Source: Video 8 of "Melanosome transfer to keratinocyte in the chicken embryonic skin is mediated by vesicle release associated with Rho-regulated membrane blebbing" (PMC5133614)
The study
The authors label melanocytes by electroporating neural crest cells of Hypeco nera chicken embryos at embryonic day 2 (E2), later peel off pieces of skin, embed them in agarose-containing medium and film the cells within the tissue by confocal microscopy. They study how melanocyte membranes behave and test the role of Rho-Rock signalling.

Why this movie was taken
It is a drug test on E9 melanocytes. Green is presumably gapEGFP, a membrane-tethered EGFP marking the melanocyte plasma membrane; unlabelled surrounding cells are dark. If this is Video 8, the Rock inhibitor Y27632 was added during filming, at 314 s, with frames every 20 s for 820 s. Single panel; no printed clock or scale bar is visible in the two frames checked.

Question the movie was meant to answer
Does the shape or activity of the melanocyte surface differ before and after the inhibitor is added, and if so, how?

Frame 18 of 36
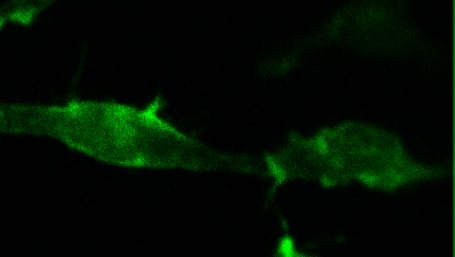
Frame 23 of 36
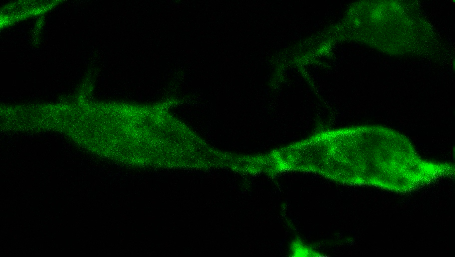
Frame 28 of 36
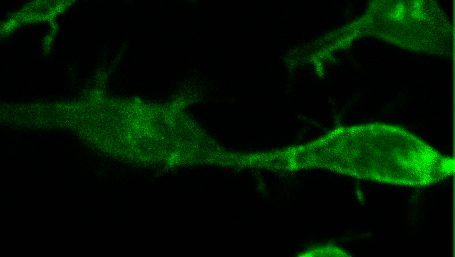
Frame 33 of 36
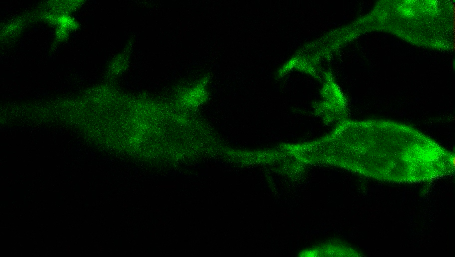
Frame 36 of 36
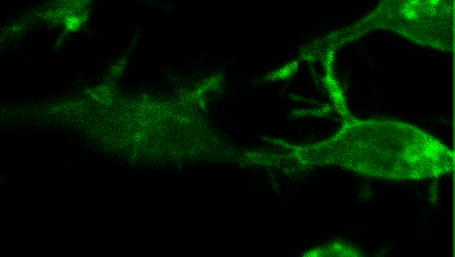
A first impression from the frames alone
Touch and answer: a thread from one melanocyte approaches, and the target cell grows a tuft at that spot and extends back. Seen: the upper neighbour lengthens a thread towards the right-hand body (frames 20-23), and a faint tuft appears on the facing edge at frames 21-22. The thread then shortens (24-26) while the tuft grows into diverging threads (24-29) and a sheet aimed back at the sender. Inference: a filopodial touch may trigger local protrusion in the touched cell, a reciprocal exchange between melanocytes. The faint tuft is visible about when the thread arrives or just before, so mutual growth, a shared cue or refocusing are alternatives.

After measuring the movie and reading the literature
Two cells' threads meet; touch not shown as trigger
After a Rock-blocking drug is added, a thread from one chick pigment cell meets a small tuft on its neighbour, but in this single event the tuft is already visible one frame before the two join, so a response to touch is not shown.

This is one event in one movie, and the tests that would show a cause (volumes, two colours, touched against random sites) cannot be run on it. What can be said is narrower.

Seen: in E9 chick skin after a Rock inhibitor was added, the upper melanocyte grows a thread across the gap and shortens it. The facing shoulder of the right-hand cell raises a tuft that branches and later becomes a sheet bridging the gap. Supplementary figure S4 shows the same final bridge.

The order does not favour a trigger by touch. The tuft stands well above background at frame 21, when the thread is still separate at all five thresholds tried in a lower-threshold test, with joining at frame 22. The margin is small: one frame, and a gap of 4-12 pixels depending on threshold. The cell's brightness is flat between frames 20 and 21 but steps up at frame 22, so growth across contact cannot be judged. The same shoulder also carried a short thread in frames 8-12, before the drug, though defocus prevents following it to frame 21.

Comparison sites are mixed. On this edge 3 of 4 protrusion sites had no visible toucher, yet all three came after the contact and were fainter; the touched site was first and by far the largest. Other cells' protrusions with no visible partner enlarge at roughly the same time as the touched one, and S4 shows a large unpartnered fan. In the untreated E7 movie, 0 of 2 clear meetings was followed by a new tuft. In both, the partner's thread was already present before they met; but that movie is a projection of younger, untreated cells, so a meeting may be a crossing.

The best account is ordinary, at about 65%: Rock inhibition replaces blebs with filopodia and sheets, as the authors report, and two such protrusions met. A shared drug effect is inferred; touch, a cue before contact, and depth shift remain possible.

The paper pictures the tuft and bridge in S4 without remark, and no retrieved passage discusses contact between melanocytes. The nearest known result I opened is reciprocal guidance of FGF cytonemes in Drosophila, shown with two colours and ablation. What is left as new here is a single unexplained meeting of like pigment cells.

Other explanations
1. Touch-triggered answer (first reader's inference): about 12%. For: the touched site was first, largest and aimed at the sender; untouched sites on this body followed contact. Against: tuft visible one frame earlier at every threshold; 0 of 2 in E7. Needs an earlier out-of-plane or sub-resolution touch, or means only that touch enlarged an existing tuft, which the f22 focus step leaves undecided. 2. Guidance before contact (diffusible or matrix cue): about 13%. For: both sides point at each other and re-bridge by f30-32. Against: one event; fans also point into empty space. 3. Refocusing reveals an existing tuft: about 10% as main cause. For: f13 jump, f19 and f22 steps. Against: flat at f20-21, and the thread visibly lengthens. Codec or splice artefact: unlikely. The frames match a second encoding (r 0.96-0.985) and S4 shows the same bridge; but the second copy freezes faint gap pixels (2.48 at f19-21), so it is no independent check on order. Probabilities are judgement.

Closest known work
Nearest opened: PMC9203819 (passages). Drosophila FGF-sending and FGF-receiving cytonemes reach towards each other, touch tips, and each side's cytonemes depend on the other's. Same: reciprocal protrusions meeting in a gap. Differs: two tissues, two colours, ablation tests, no Rock inhibitor. Left as new here: only one unexplained meeting between like pigment cells. PMC7862658 (passages): myotube filopodia at contacts and free edges; new protrusions often follow retraction at the same region; Y-27632 changes shape. PMC4764569 (passages): zebrafish airinemes stabilise on melanophores but retract after touching like cells. PMC3434160 (passages): neurons extend filopodia towards muscle through a target-derived factor. PMC4552721 and PMC3877381 (not opened, abstract openings only): neural crest cells collapse or repolarise protrusions on contact, the opposite sign.

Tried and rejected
Corrected from the first version: I had said the E7 touch at f9-12 left no tuft. A short thread of the upper cell lies at that spot from f8, before the touch, and a stub is still there at f13. Lower thresholds shrink the f21 gap from 12 to 4 px without closing it. The second encoding was tried for order and rejected (frozen gap pixels). The ring kymograph is unreliable after f29 because the mask absorbs the sheet; merged-body centroids were not used. The top-left box includes the label at f13-15, ignored; fixed boxes drift, so peak timings are approximate. A weak f20 upper-edge peak at x~299 (8.8) was not counted as a site.

